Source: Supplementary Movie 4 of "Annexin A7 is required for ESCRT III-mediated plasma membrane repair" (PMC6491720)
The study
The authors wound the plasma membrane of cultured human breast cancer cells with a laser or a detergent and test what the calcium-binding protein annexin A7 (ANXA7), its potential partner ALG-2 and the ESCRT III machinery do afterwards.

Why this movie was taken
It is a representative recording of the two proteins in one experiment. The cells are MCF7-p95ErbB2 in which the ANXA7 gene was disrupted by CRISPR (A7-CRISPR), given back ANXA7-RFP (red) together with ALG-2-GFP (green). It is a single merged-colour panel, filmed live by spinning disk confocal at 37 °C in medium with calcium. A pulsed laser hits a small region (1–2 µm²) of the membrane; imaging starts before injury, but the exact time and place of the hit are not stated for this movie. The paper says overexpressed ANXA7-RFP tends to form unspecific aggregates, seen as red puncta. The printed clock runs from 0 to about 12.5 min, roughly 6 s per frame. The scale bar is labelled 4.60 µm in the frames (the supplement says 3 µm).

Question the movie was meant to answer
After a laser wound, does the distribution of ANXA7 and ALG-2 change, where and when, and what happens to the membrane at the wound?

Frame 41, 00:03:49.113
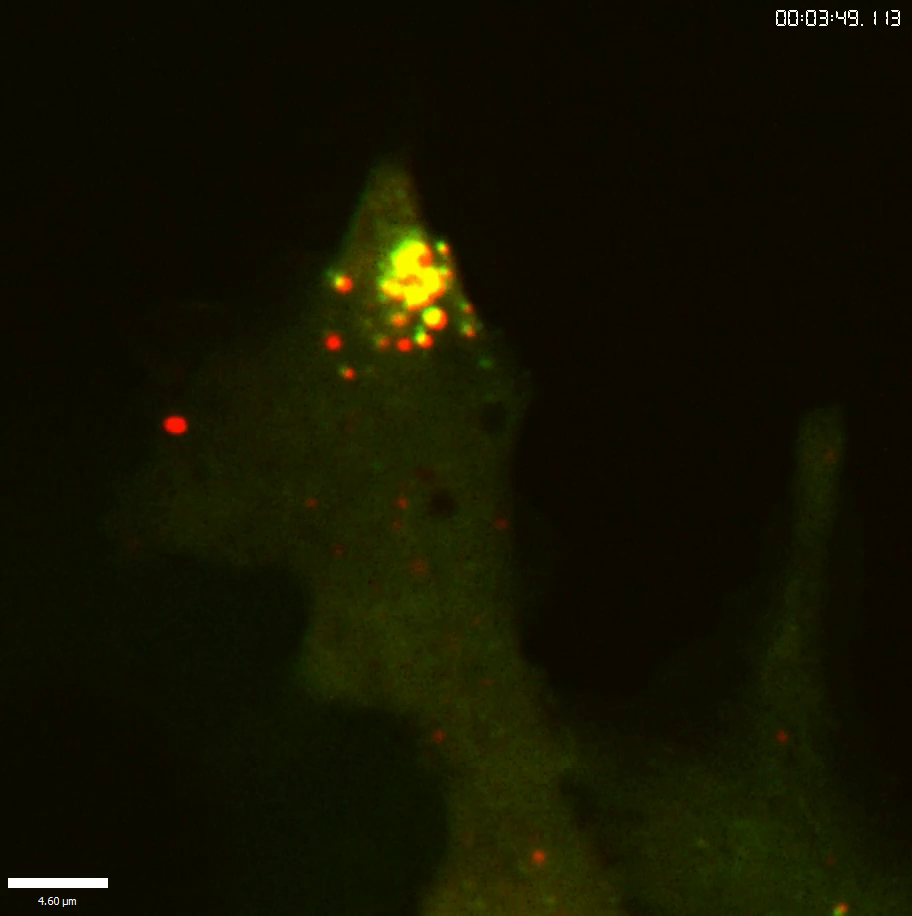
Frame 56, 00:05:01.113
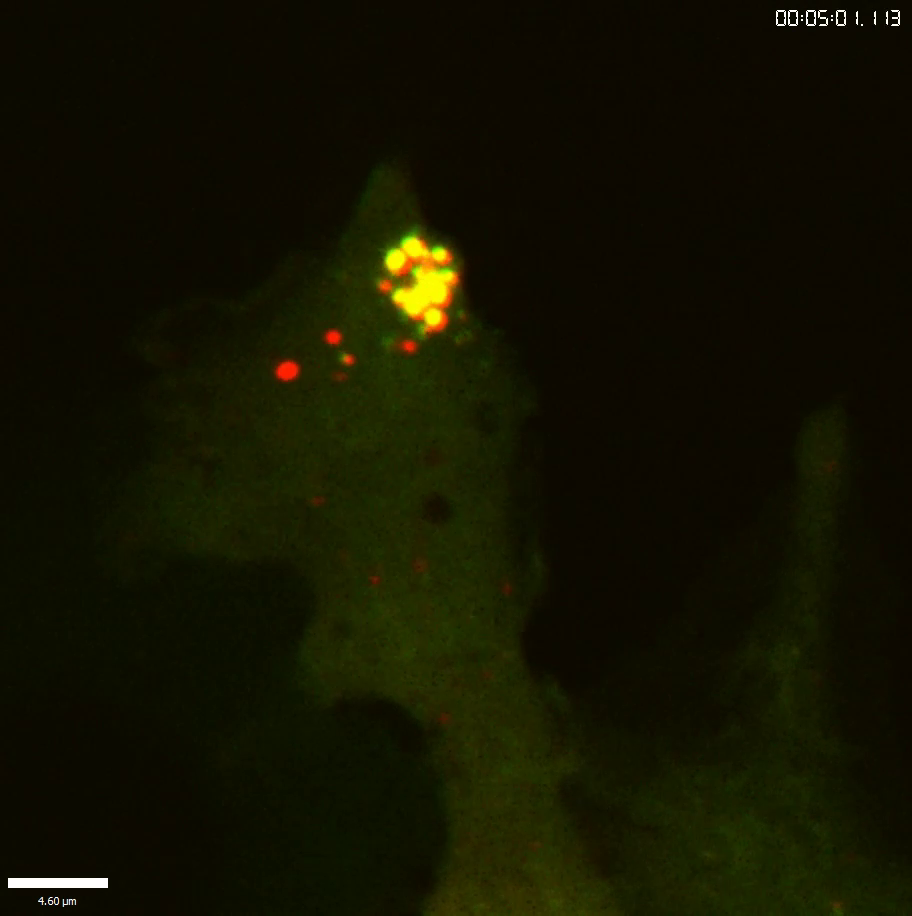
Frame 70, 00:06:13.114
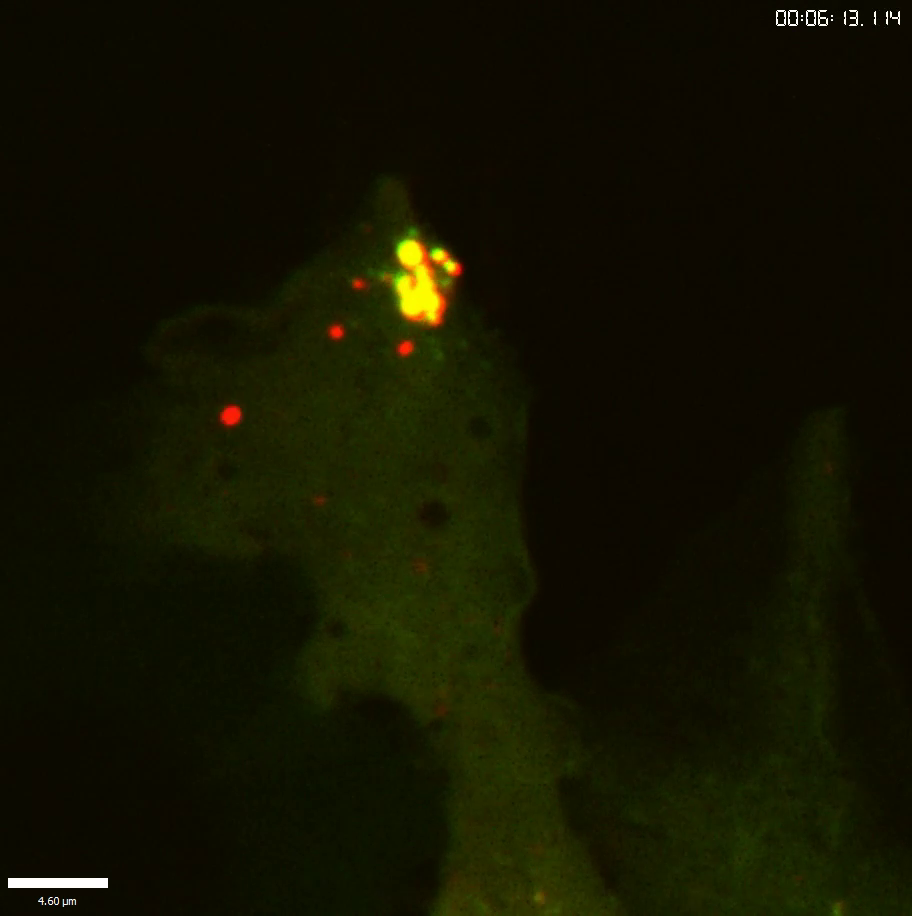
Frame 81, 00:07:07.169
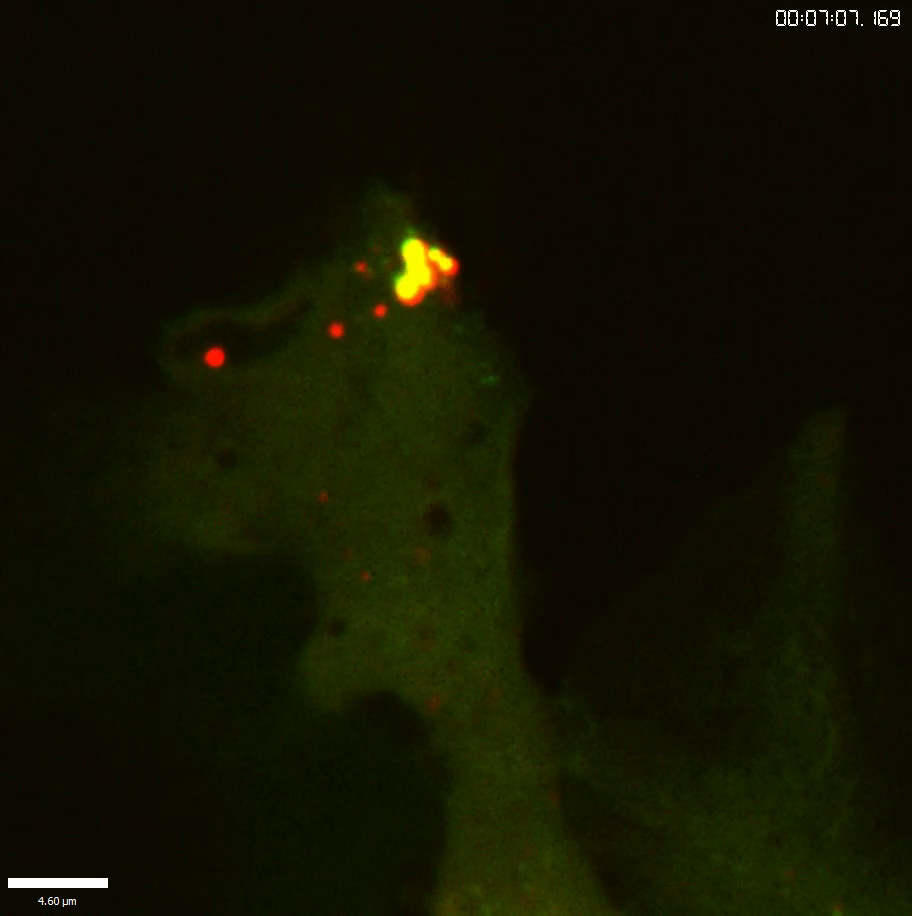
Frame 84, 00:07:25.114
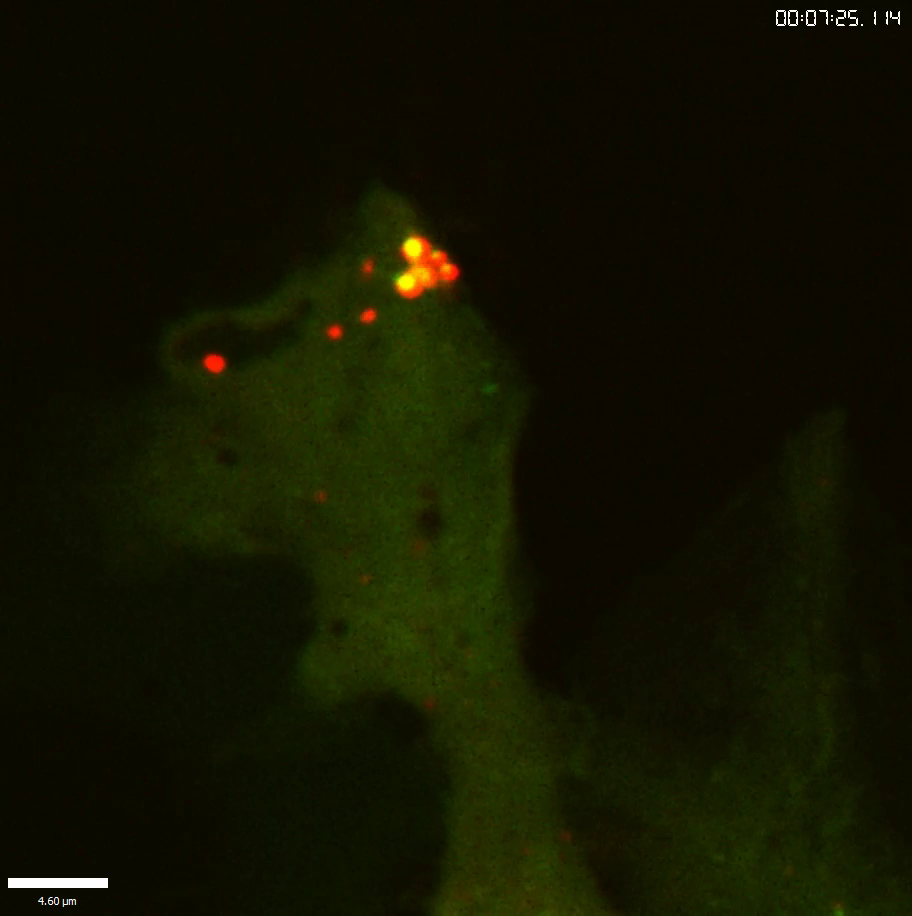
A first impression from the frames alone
The cluster stays fully loaded for minutes after the surrounding tip zone has returned to a diffuse state. Frames: at 127-211 s the whole tip has raised signal of both proteins and many loaded satellites. By about 250-300 s this zone has dimmed and most satellites are gone, yet the cluster is at its brightest. It keeps ALG-2 until 439-457 s, then loses it abruptly. Inference: either calcium is confined to a micrometre-scale pocket, or the assembly becomes self-sustaining and holds ALG-2 at low calcium until a threshold or an active step releases it. The second option would be hysteresis rather than a passive calcium readout.

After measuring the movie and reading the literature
Wound cluster suddenly returns ALG-2 to the cell
In one wounded cell, a clump of two calcium-sensing repair proteins stayed loaded for minutes after the rest of the cell had calmed down, then within about 25 seconds lost most of its ALG-2 while ALG-2 rose in the cell interior and annexin A7 stayed in the clump.

The boldest claim kept rests on one event in one cell: a wound cluster lost most of its ALG-2 within about 25 s while keeping annexin A7 (ANXA7). It was seen in 0 of 3 other wound movies opened. The test that would give its cause, calcium imaging or chelation, cannot be run here.

After wounding, puncta of both proteins appear across the cell, then thin out from the far end towards the tip, although weak far puncta are detected again later. A cluster of round bodies remains. The reader's timing holds: cytoplasm 5 um away peaks near 145 s and has dimmed by 267 s, while the cluster's green/red ratio is 0.85 at 260 s and 0.82 at 420 s. 'Fully loaded' does not hold: a quarter or more of the green pixels are clipped and green area shrinks about 60% between 253 and 439 s, with red shrinking too.

Between 439 and 463 s summed green falls about fourfold and red hardly at all, in separate balls in the same frames, small ones most. Green in the same cell's cytosol rises at 7 of 7 positions, nearest first, reaching 18-26 um about 24 s after the near peak; neighbour and background are almost flat. This is seen; that the cytosolic ALG-2 comes from the cluster is inferred, since mass balance does not close with clipped pixels. A step at about 300 s also raises cytosolic green, but the cluster loses red as well, so it is not selective.

The simplest cause, untested, is local calcium at a still-leaking wound that finally falls. It fits the early inward retreat, quick off-loading in a neighbour's spike and same-frame loss. Against it, large balls keep green cores, no structural event marks 439 s, and Movie 5 bodies hold ALG-2 to 620 s without a drop. Hysteresis or size-dependent retention are not excluded, so the reader's two options stay open.

Persistence after surroundings clear was measured in Movie 5 as well; Movie 1 shows a lasting cluster by eye only.

The paper shows the cluster at 540 s, intracellular recovery by ~300 s and, in Fig 4c, late extracellular green below red, and describes shedding. It does not, in the parts read, report ALG-2 returning to the cell. The nearest opened study, PMC13374510, describes annexin/ALG-2 clusters that plug and are extruded. What is left is the order of release, ALG-2 before ANXA7, in one cell.

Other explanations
1) Self-sustaining ANXA7/ALG-2 assembly with hysteresis and threshold release (~12%). For: rounded bodies keep ANXA7; A7 phase separates in vitro (PMC10634317, abstract only); Movie 5 stays partly loaded. Against: satellites off-load earlier; same-frame loss in separate balls suggests a shared diffusible signal. Needs chelation at ~300 s or FRAP: not available.
2) Size-dependent retention (buffering, avidity, slow exit) under smoothly falling calcium (~15%). For: small balls lose most, large cores last; cytosolic rise starts at 427 s; cluster area shrinks for minutes beforehand. Against: most loss falls within ~25 s.
3) Active removal, e.g. ESCRT-III/VPS4 turnover (~8%). For: VPS4 disassembles ESCRT-III at wounds. No marker here.
4) Artefact (~5%): bleaching, focus or display change do not fit (red steady over the drop, cytosolic green up, neighbour and background nearly flat). Clipping is real and limits amplitude and onset. Shedding alone does not explain the cytosolic rise, but some shedding may occur beside it (red smears by the cluster).
Remaining ~5%: none of these.

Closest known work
Nearest opened: PMC13374510 (keyword passages): ALG-2, ANXA7 and ANXA11 at laser wounds form a protruding cluster; an annexin plug limits dye entry and ESCRT-III later extrudes it. Same: proteins, wound type, persistent cluster. Left as new: loss of ALG-2 ahead of ANXA7 with cytosolic ALG-2 rising, in one cell; the passages read do not describe it, but the whole paper and its videos were not read.
PMC6491720 (source, opened): same assay; cluster persistence shown, release not analysed, late green-below-red in Fig 4c.
PMC8755444 (keyword passages): toxin wounds; calcium transients ended by ALG-2/ESCRT blebbing; cites oscillatory recruitment of repair machinery with a bacterial toxin.
PMC5037681 (keyword passages): review; ALG-2 calcium affinities; ALG-2 then ALIX, ESCRT-III, VPS4 at wounds.
PMC9436306 (keyword passages): calcium-dependent membrane binding of ALG-2 in vitro; not a release experiment.
Search entries only, not opened: PMC10907313, PMC10634317, PMC9527316, PMC11398502. The 2014 ALG-2 wound papers (Jimenez; Scheffer) did not appear in the searches, so their release kinetics are unchecked.

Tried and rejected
Bleaching, focus or display change as cause of the 439-463 s loss: red steady, neighbour and background nearly flat.
WENT AGAINST THE READING: (a) Movie 5 has no abrupt loss; its ratio falls gradually 1.36 to 0.65 by ~219 s, stays 0.55-0.70 and rises again to 0.70 by 600 s; its largest 12 s fall (-18% at ~195 s) coincides with dips in both colours; cytosolic green and red refill together and slowly there. (b) Movie 1: largest late fall -18%; the -30% at ~60 s falls while the cluster is still forming. (c) The ~300 s step is not selective for ALG-2. (d) Puncta distances rise again late. (e) Red in the cluster also shrinks by ~45% between 253 and 439 s and by a further ~24% by 493 s. (f) Mass balance does not close: from 415 to 463 s the cluster loses ~0.46M while the rest gains ~1.12M; clipping and pixels dropping below threshold inflate the gap. (g) Neighbour spike rises by ~1.3 units late.
Not run: calcium, chelator or FRAP tests (no such data); cluster-versus-surroundings measurement in Movies 1 and 3 and the S2a page image (call budget used up).

